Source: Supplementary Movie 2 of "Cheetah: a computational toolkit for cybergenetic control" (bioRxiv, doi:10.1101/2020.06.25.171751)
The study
The authors present Cheetah, software that segments microscope images with a U-Net neural network and can use the measurements for real-time control of cells. They compare it with ChipSeg, an Otsu thresholding-based method.

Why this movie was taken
It is an open-loop (no feedback) test on mouse embryonic stem cells growing in a microfluidic chamber. The cells carry a doxycycline-inducible mCherry fused to a destabilising domain; doxycycline and trimethoprim together switch the reporter on. Cells were induced on the chip before filming; open-loop runs then used plain or drug-supplemented medium throughout, and which applies here is not clearly stated. Top row, left to right: phase contrast, mCherry fluorescence, Cheetah mask of cells classed as alive, Cheetah mask of cells classed as dead, ChipSeg mask (white = pixels called cells). Bottom: average mCherry (a.u.) in each mask over time (red, Cheetah alive; black, Cheetah dead; blue, ChipSeg). 20X objective, one image every 60 min, frames #0 to #28; the time axis has no printed unit but fits minutes. No scale bar.

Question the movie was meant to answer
How do the two methods' masks and mCherry measurements compare over time, and how do the cells classed as alive and dead compare?

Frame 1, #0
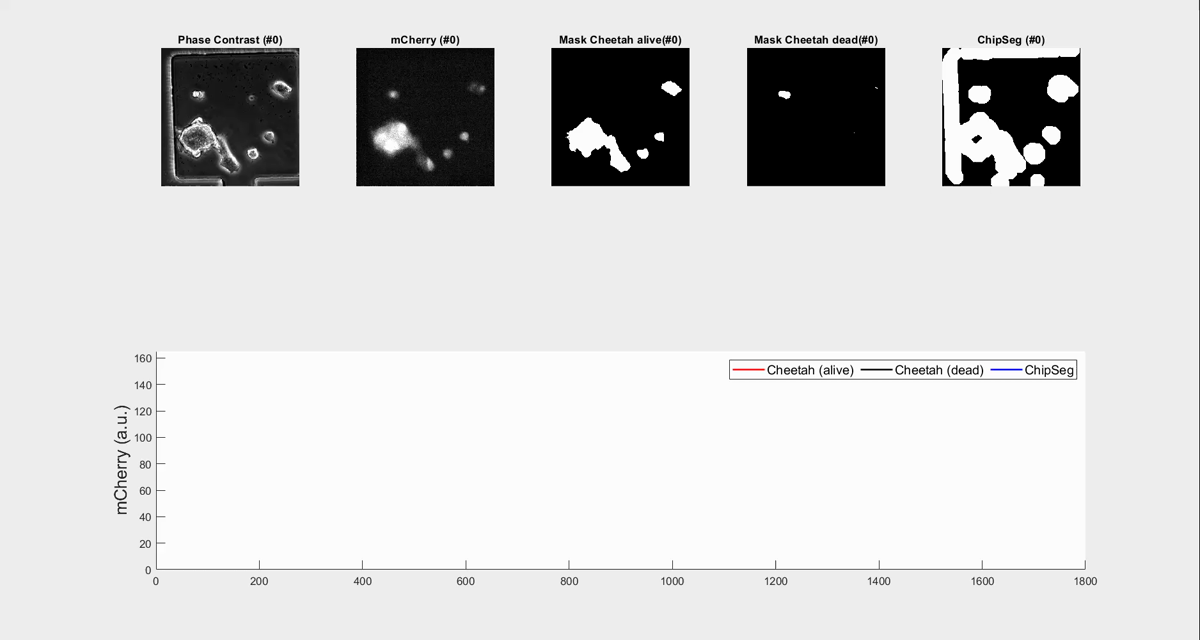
Mouse embryonic stem cells grow here as a small population in a microfluidic chamber, where perfused medium feeds them and sets their drug exposure. Their reporter has two locks: doxycycline drives transcription, and trimethoprim protects the mCherry fusion by binding its destabilising domain, which otherwise sends the protein to the proteasome (in systems of this type, the domain is a DHFR mutant). The mCherry level therefore reflects synthesis balanced against degradation and dilution by growth. With no feedback, its course will depend on whether the medium still carries the drugs: maintained if it does, falling if it does not.

The cells start already induced. A compact colony, as pluripotent cells typically form through E-cadherin adhesion, carries the strongest mCherry, partly because stacked cells add up their signal. An elongated group beside it and several isolated round cells are dimmer, so expression probably also varies between cells.

Cheetah classes the colony and most isolated cells as alive, and one small isolated body as dead. That body still holds some mCherry, so fluorescence alone does not establish viability. ChipSeg also takes in the chamber wall and wide margins around cells, which should dilute its average with non-cell background. No trace is plotted yet.

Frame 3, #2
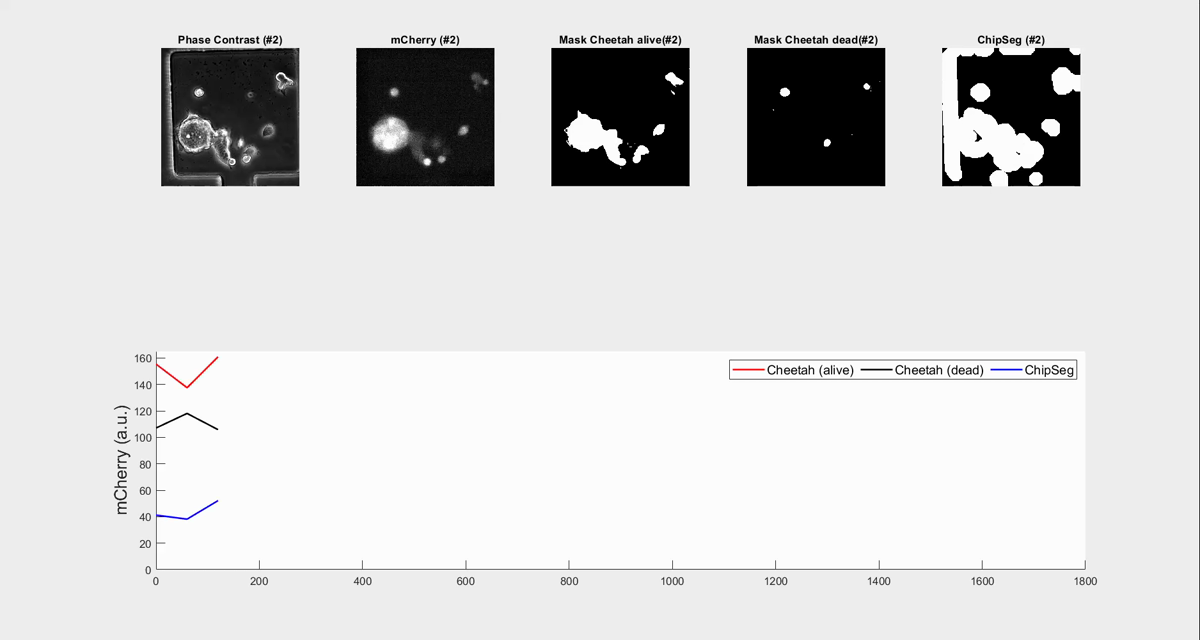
The colony is rounding into a smoother, more compact ball, probably as E-cadherin adhesion and actomyosin tension pull its cells together. Its mCherry now fills a fairly even bright disc. A thicker ball puts more reporter behind each pixel, so this need not mean new synthesis; a focus shift could also contribute. The neighbouring elongated group and nearby single cells have rearranged into irregular, rounded pieces that lie closer together, suggesting contraction, movement or early damage.

Cheetah now classes two more small bodies as dead, one beside that group and one near the cells at the chamber's far side. These may be dying cells or fragments, but no independent death marker confirms it.

Alive-class mCherry dips and recovers (about 155, 138, 160), so there is no sustained reporter loss yet, and the drug condition remains unresolved. The dead-class average, near 110, rests on very few bodies. ChipSeg reads only about 40 to 50, as expected if its broad mask includes dark background.

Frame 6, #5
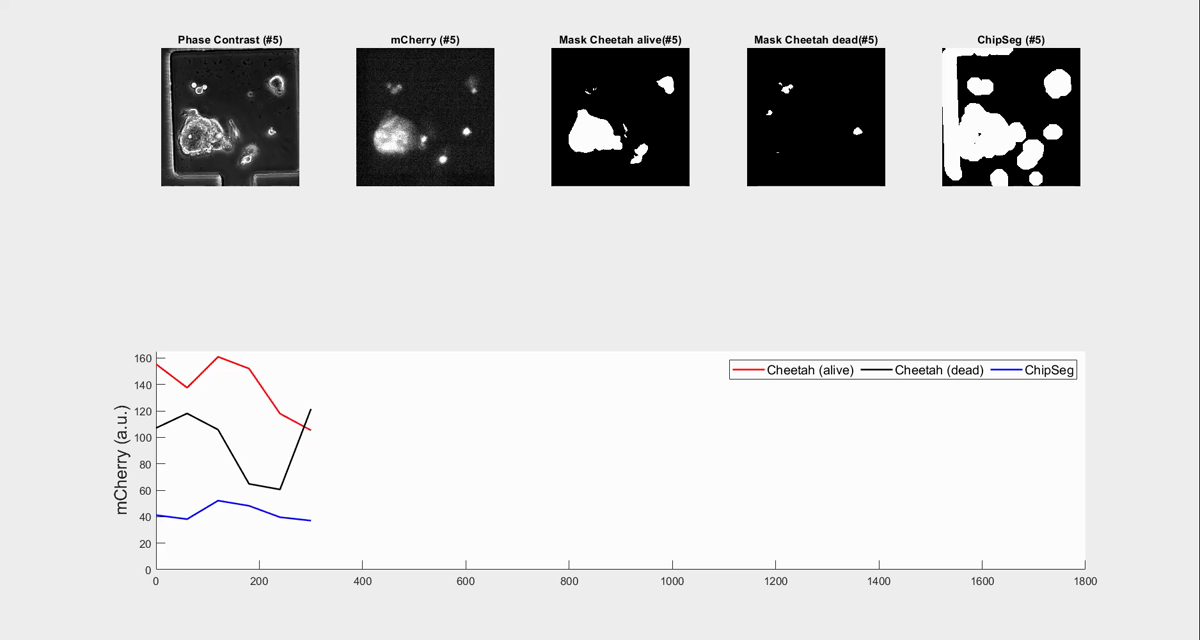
The living cells are losing mCherry: the alive-class average falls from about 160 to 105, mostly between #3 and #4, and ChipSeg falls too (52 to 37). The area classed as alive hardly changes, so mean times area also drops by more than a third; spreading alone would dim the colony but conserve that total. Reporter decay after reduced drug supply fits, though focus drift is possible. Each mCherry image is stretched to its own range, so only the traces show this dimming.

The main colony gives up its ball shape from #3 and becomes a broad, irregular, patchier mass that takes in part of the adjacent group, probably by crawling and new cell–cell contacts. The rounding in my last note was therefore transient.

The isolated body above the colony, called alive at #3 and #4, breaks into three or four small refractile pieces at #4 and #5 and is then called largely dead. So many unequal pieces suggest blebbing or fragmentation rather than division. A single spread cell on the far side shrinks to about half its area at #5 and joins the dead class, lifting that average from 61 to 121. Its total mCherry barely changes, so shrinkage has concentrated the reporter without new synthesis. A formerly dead-class body beside the group leaves the class, so the labels remain unreliable.

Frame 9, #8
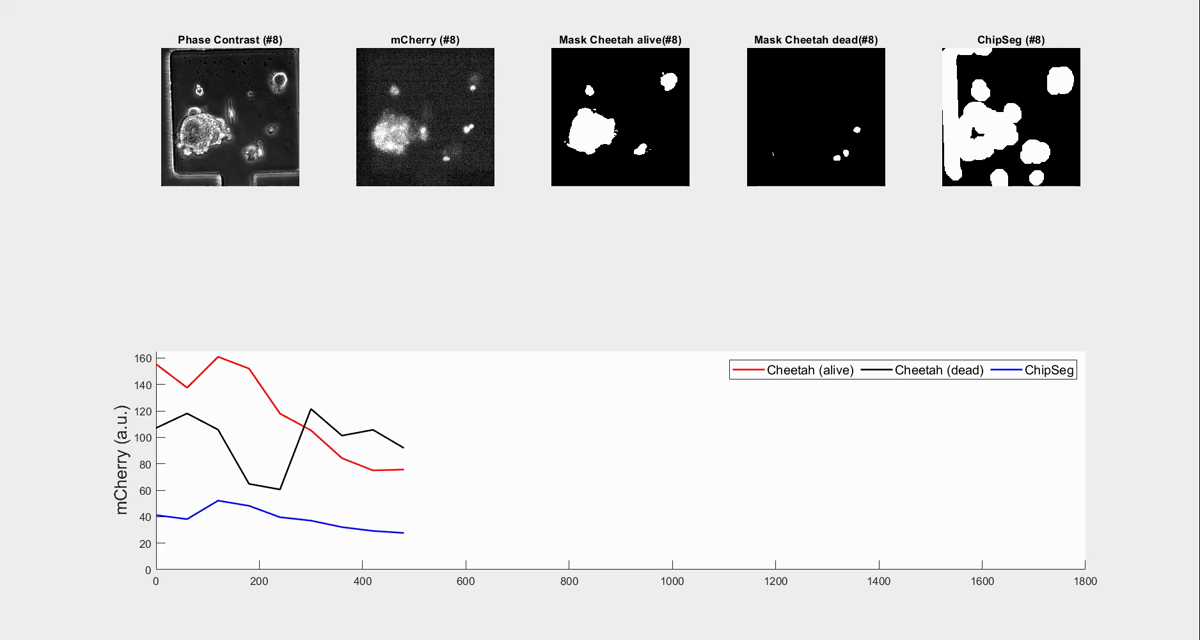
The living cells are losing mCherry, and the loss is now slowing. The alive-class average falls from about 105 to 84 to 75, then holds near 76, while ChipSeg eases from about 37 to 28. With a cell cycle of 11–14 h in serum (PMC6541595), growth dilution alone would remove only about a quarter in five hours, yet the level has roughly halved since #2. Faster turnover than synthesis therefore fits. In a comparable doxycycline/trimethoprim reporter line, washing out both drugs removed 80% in 8 h (PMC6775159), so full withdrawal remains possible, although the levelling at #7–#8 is early for it.

The alive-class area is unchanged, so spreading does not explain the fall. The compact cell that shrank at #5 stays dead-class and keeps nearly all its signal, which argues against bleaching or a weaker lamp as the main cause. It may retain reporter because its turnover has stopped. Dead-class mCherry falls less, from 121 to 92, and stays above alive, but membership keeps changing.

The colony persists as a bumpy cluster, so its dimming does not look like wholesale death. ChipSeg opens a hole inside it that Cheetah fills, probably missed cell area. The fragmented body above draws back into one small body and is called alive at #7 and #8, so its state is unclear. An elongated, dim cell stretches out beside the colony.

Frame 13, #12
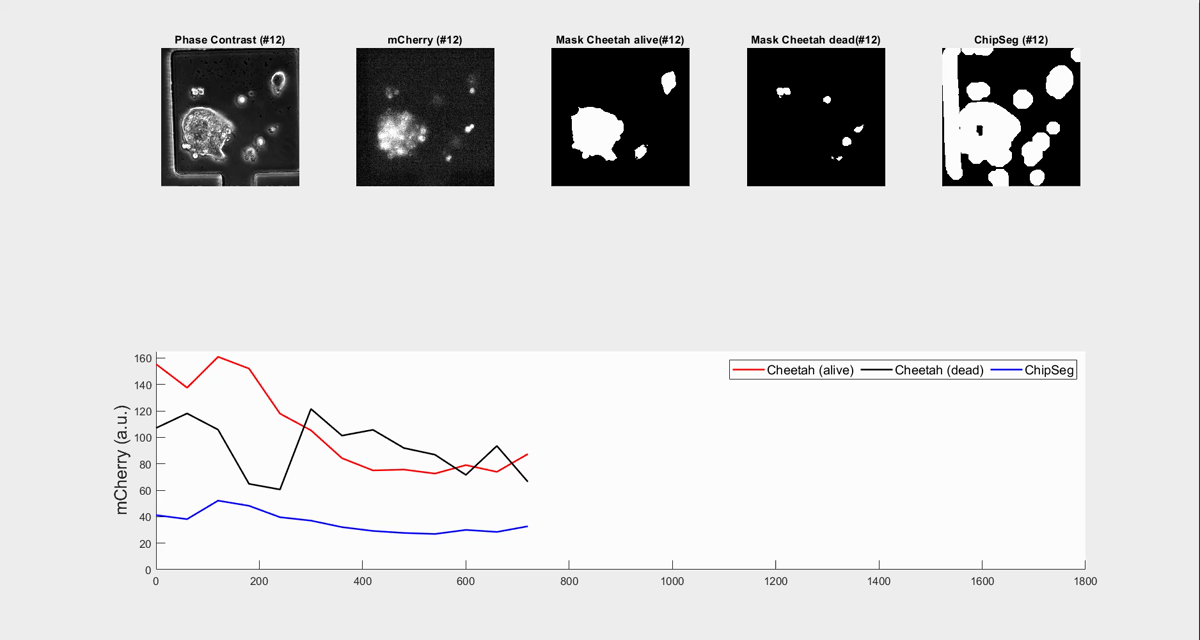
The living cells have stopped losing mCherry and are beginning to rebuild their total. The alive-class average hovers at 73–79, then reaches about 88 at #12, and ChipSeg follows (about 27 to 33). Meanwhile the colony spreads by about a third, so mean times area has risen by nearly half since #8. Spreading should lower brightness per area; holding it steady therefore implies net synthesis. This weakens my drug-withdrawal explanation, because a washed-out reporter should keep falling. The compact dead-class body on the far side changes little, so a brighter lamp is not an obvious cause.

The colony extends a broad rim and a pointed protrusion, as adherent cells do when they crawl outward. Its mCherry resolves into bright patches, probably cells with unequal expression or differing depth.

The elongated cell beside the colony was already separate at #8; at #9 it is rounded and refractile, and stays classed as dead with little mCherry. Detachment and death would fit. The body above the colony is also called dead from #9, partly alive at #11, and multi-lobed again at #11 and #12, so fragmentation is plausible. Dead-class mCherry swings from 92 to 67, with a rise to 93 at #11 when a bright body on the colony rim is counted for one frame, so membership explains much of the swing.

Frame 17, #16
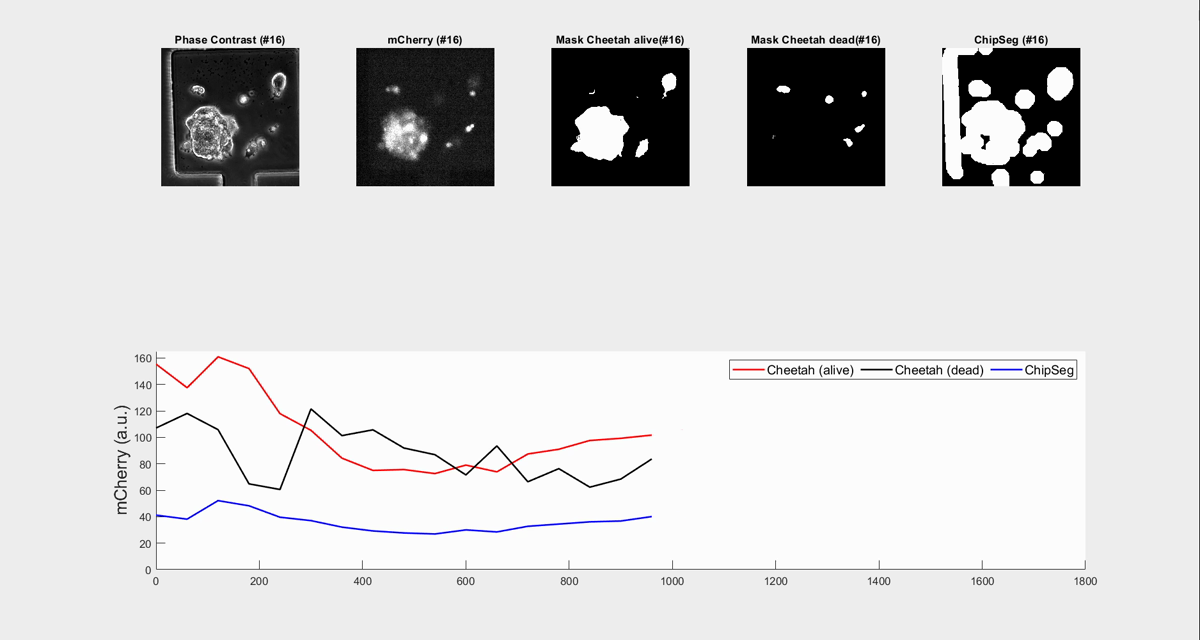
The living cells are now regaining mCherry: the alive-class average climbs at every point from about 88 to 102, and ChipSeg rises from 33 to 40. Drug withdrawal alone cannot explain that. Continued induction fits better, with new fusion protein made and stabilised faster than it is lost. Cell stacking is a poor alternative, because the colony's area also grows slightly and mean times area rises by about a fifth. The isolated, single-layer-like cell at the far side brightens too, while the compact dead-class body near it does not, which also argues against a focus or lamp change across the whole field.

The colony draws in its pointed protrusion, becomes oval with a smooth bright rim by #14, then pushes out several flat lobes at #15 and #16. Its mCherry stays patchy throughout. At #16 one dim cell protrudes from the side facing the chamber wall. No division is resolved.

The small group beside the colony is called partly dead at #14 and #15, then mostly alive and spindle-shaped at #16, so its state is ambiguous. Dead-class mCherry swings between 63 and 83. Its last rise comes as dim pieces of that group leave the class and the brighter body above the colony is counted almost whole, so it need not mean synthesis in dead cells.

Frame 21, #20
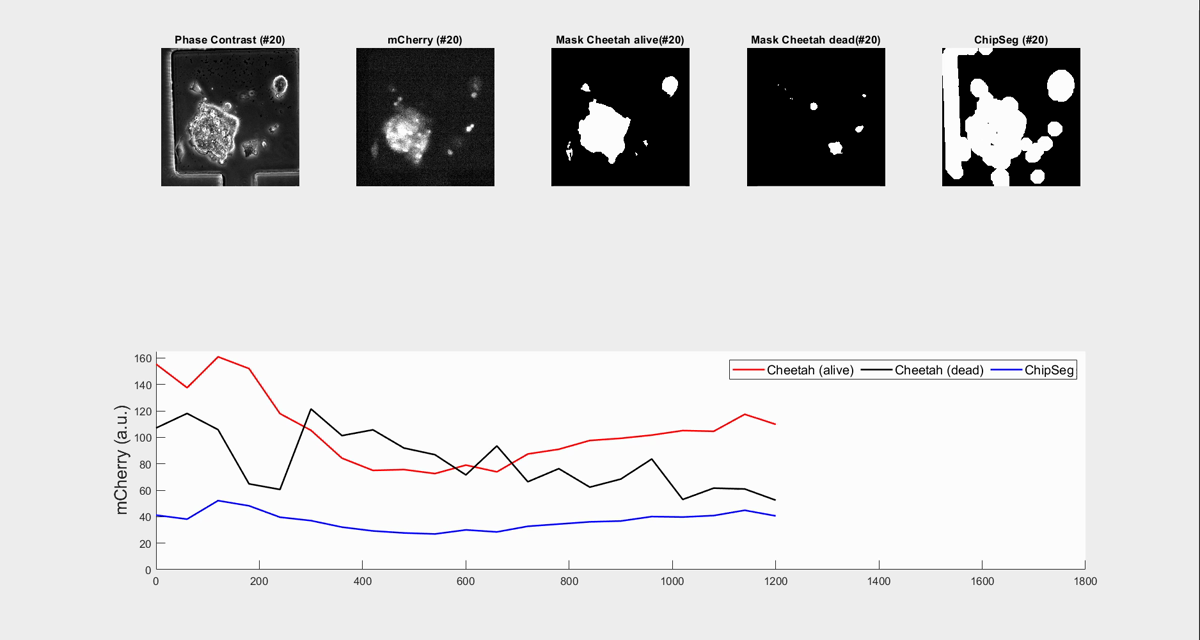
The living cells' mCherry recovery is slowing. The alive-class average edges from 102 to about 105, jumps to 117 at #19, then slips to 110; ChipSeg shows the same bump and ends where it began, near 40. Mean times area also ends where it began, so synthesis is probably close to balancing loss, still well below the starting level. The compact dead-class body brightens with the others at #19, so the bump is probably partly an imaging effect.

One cell leaves the colony at #16–#17 and spreads along the chamber wall as a thin spindle by #19, so it is alive and adherent, with low mCherry. The colony stays cohesive, but its surface breaks up into many small rounded, refractile bodies, perhaps rounding or shed cells.

The body above the colony loses mCherry-bright beads toward the colony at #17–#18, leaving a pale, flattened remnant. The round refractile body disappears from its place by #17; a smaller ring almost without mCherry lies on the colony rim, possibly its remains. These losses help drop the dead-class average in one step at #17 (83 to 53). The small dim group then passes into the dead class (an arc at #18, a compact patch at #20), although it looks spread and star-shaped. The far compact body keeps its bright signal, so dead-class bodies differ: some retain reporter, others have lost it.

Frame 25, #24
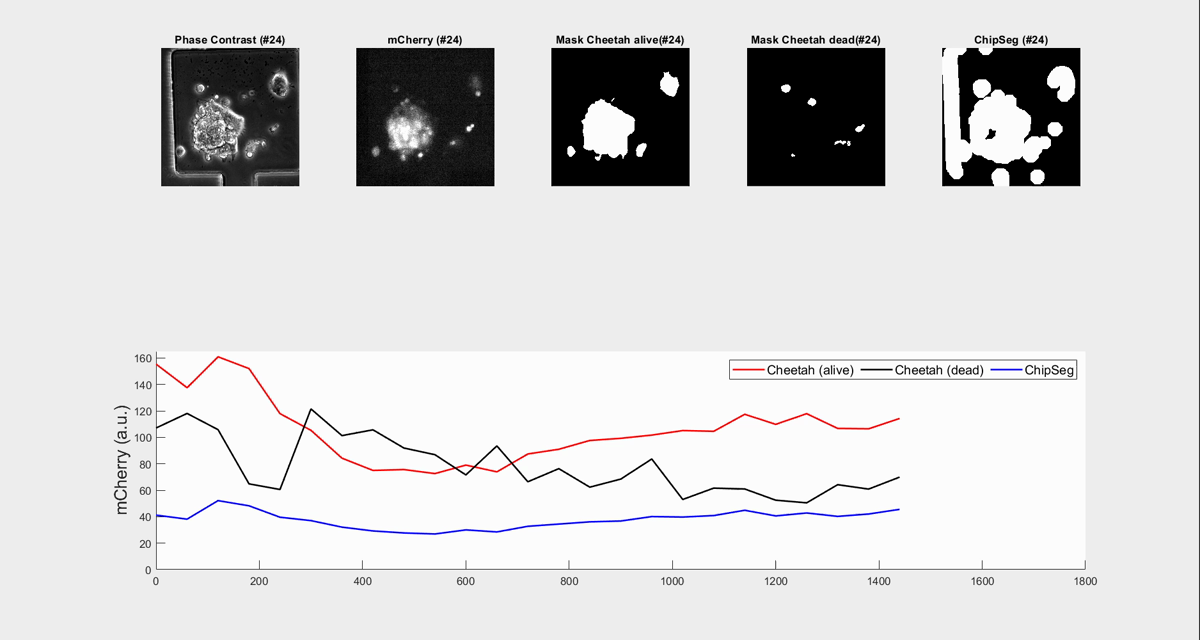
The living cells hold mCherry per area near a plateau while their total keeps growing. The alive-class average moves between about 107 and 118 and ends at 115, and ChipSeg stays at 40 to 45, but the alive-class area expands, so mean times area rises by nearly a fifth. The isolated far-side cell enlarges and gains total signal, while the compact dead-class body nearby gains little. Reporter synthesis is therefore probably keeping pace with growth and loss rather than merely with loss. ChipSeg again leaves a hole in the colony that Cheetah fills, probably missed cell area.

The spindle cell on the chamber wall accumulates mCherry too, then lets go and rounds up between #23 and #24. Rounding concentrates its signal; it could precede division or death, and Cheetah still calls it alive.

The dim group beside the colony is still called dead at #21, alive at #22 and #23, and mostly alive at #24. My #20 wording that it passed into the dead class describes the label only: dead cells would not revive. The pale remnant above the colony instead rounds up at #23–#24 and becomes a compact dead-class patch with little mCherry, so there the label follows a real change of shape.

Dead-class mCherry rises from 53 to 70, mainly once the dim group leaves the class, so changed membership explains it better than synthesis.

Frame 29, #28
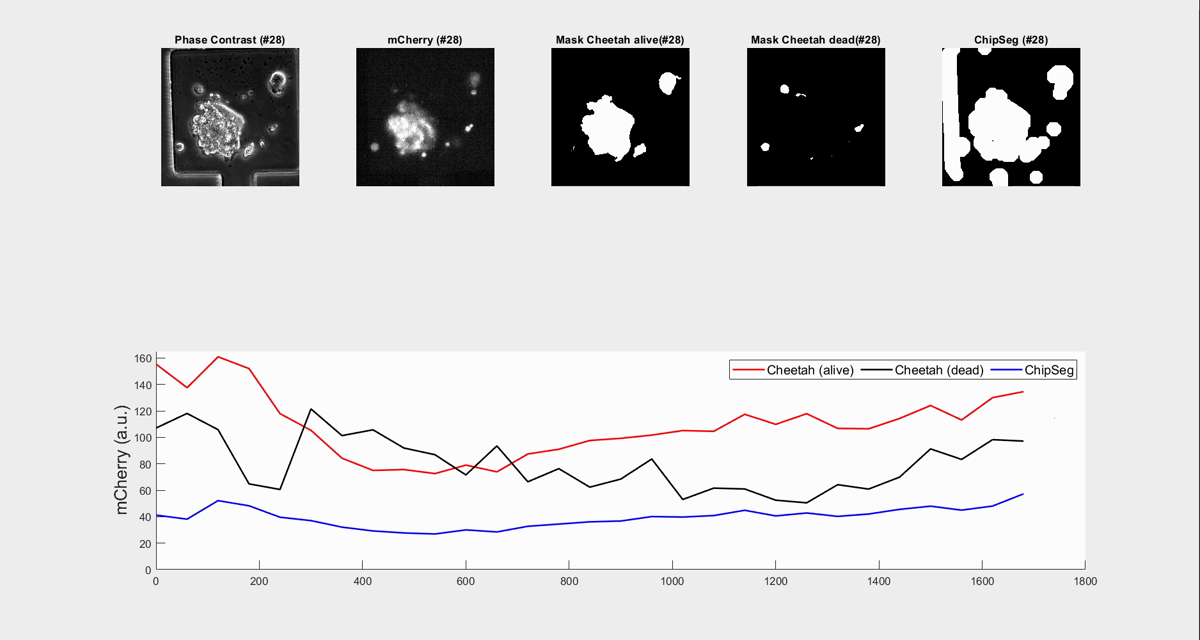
The living cells now raise mCherry per area as well as in total. The alive-class average dips at #26 but otherwise climbs from 115 to 134, nearly double its low of about 73 though still below the start. The alive-class area no longer grows, so this is net accumulation, and continued induction remains the best fit. The isolated far-side cell gains over a third in total signal without enlarging, whereas the compact dead-class body beside it stays nearly constant, so neither stacking nor a field-wide brightness change explains the rise. The colony's mCherry stays patchy, and rounded refractile bodies bulge from its edge.

ChipSeg's last jump, from 48 to 57, is larger in proportion than Cheetah's rise. Its false hole closes and bright interior cells are counted again, which accounts for roughly two fifths of the jump, so it overstates the change.

The wall cell that rounded at #24 stays round and unattached-looking for four hours without dividing. Its total mCherry stops rising and it is called dead from #26, which together make arrest or death likely. The body above the colony also stays round, dim and dead-class. Dead-class mCherry rises from 70 to 97, mostly at #25, when dim pieces leave and the compact body weighs more. Bright and almost empty bodies share that class, so average mCherry does not separate dead from alive.

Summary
These mouse embryonic stem cells make mCherry when doxycycline drives transcription and trimethoprim shields the fusion from degradation, so its level reflects synthesis against degradation and dilution. Already induced, the living cells start near 155 and peak near 160 at #2 (2 h). They then lose about half their signal by #7, hold at 73–79 through #11, and recover to about 102 at #16, 110 at #20 and 134 at #28. Mean times area falls by about half from #2 to #8 and then rises about 2.4-fold by #28, so the total reporter falls and recovers, not just its density. The recovery argues against drug withdrawal throughout, because a comparable line lost 80% within 8 h of washout (PMC6775159), and favours continued induction; the medium is not stated.

The main colony stays cohesive. It rounds up by #2, takes in neighbours by #5, spreads by #12, then becomes lobed and covered in small refractile bodies by #28. One cell leaves it at #16–#17, spreads on the chamber wall, rounds at #24 and is probably dying by #28. A body above the colony fragments and loses most of its mCherry. No division is resolved, and no independent marker confirms death.

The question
Partly. Both methods follow the same fall and recovery, but ChipSeg reads only 27–57 against Cheetah's 73–160, because its mask includes chamber wall and wide margins (#0, #12, #28). They disagree on the outcome: ChipSeg ends above its start (57 versus 41), Cheetah's alive class below (134 versus 155). The main reason is probably dilution: Cheetah's alive cells fill about 24% of the ChipSeg mask at #0 but 37% at #28. False colony holes that open and close add further error. Cheetah's outlines fit the cells more closely, but no manual reference is shown.

Dead-class mCherry is erratic, exceeding the alive value at #5–#9 and #11 but falling to about half at #20. The class mixes bright and nearly empty bodies, and labels switch (#4–#5, #20–#24), so its average cannot support a firm alive–dead comparison. Individual bodies are more informative: a compact one on the far side keeps a nearly constant signal from #5 to #28 while the colony dips and recovers.

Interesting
First, the recovery does not look like cell stacking. Summed signal rises, an isolated far-side cell and the cell on the wall gain mCherry too, and the compact dead-class body does not. I am moderately confident; a constitutive second fluorophore and confocal volumes would settle it.

Second, the early dip may reflect a temporary shortage of drug followed by a slow response. In the study's feedback-control movie, mCherry falls in drug-free medium and begins a clear rise only about four to five hours after the drugs return. Confidence is low, because no drug record is shown here; a dye in the inducing medium would test it.

Third, the colony's area roughly doubles by #16, partly by taking in neighbours, then stays almost level. Cells in serum typically cycle in 11–14 h (PMC6541595), so growth into depth, slowed division or cell loss are all possible. Confidence is low, since height is unseen; nuclear counts with a live death dye would distinguish these and check Cheetah's labels.

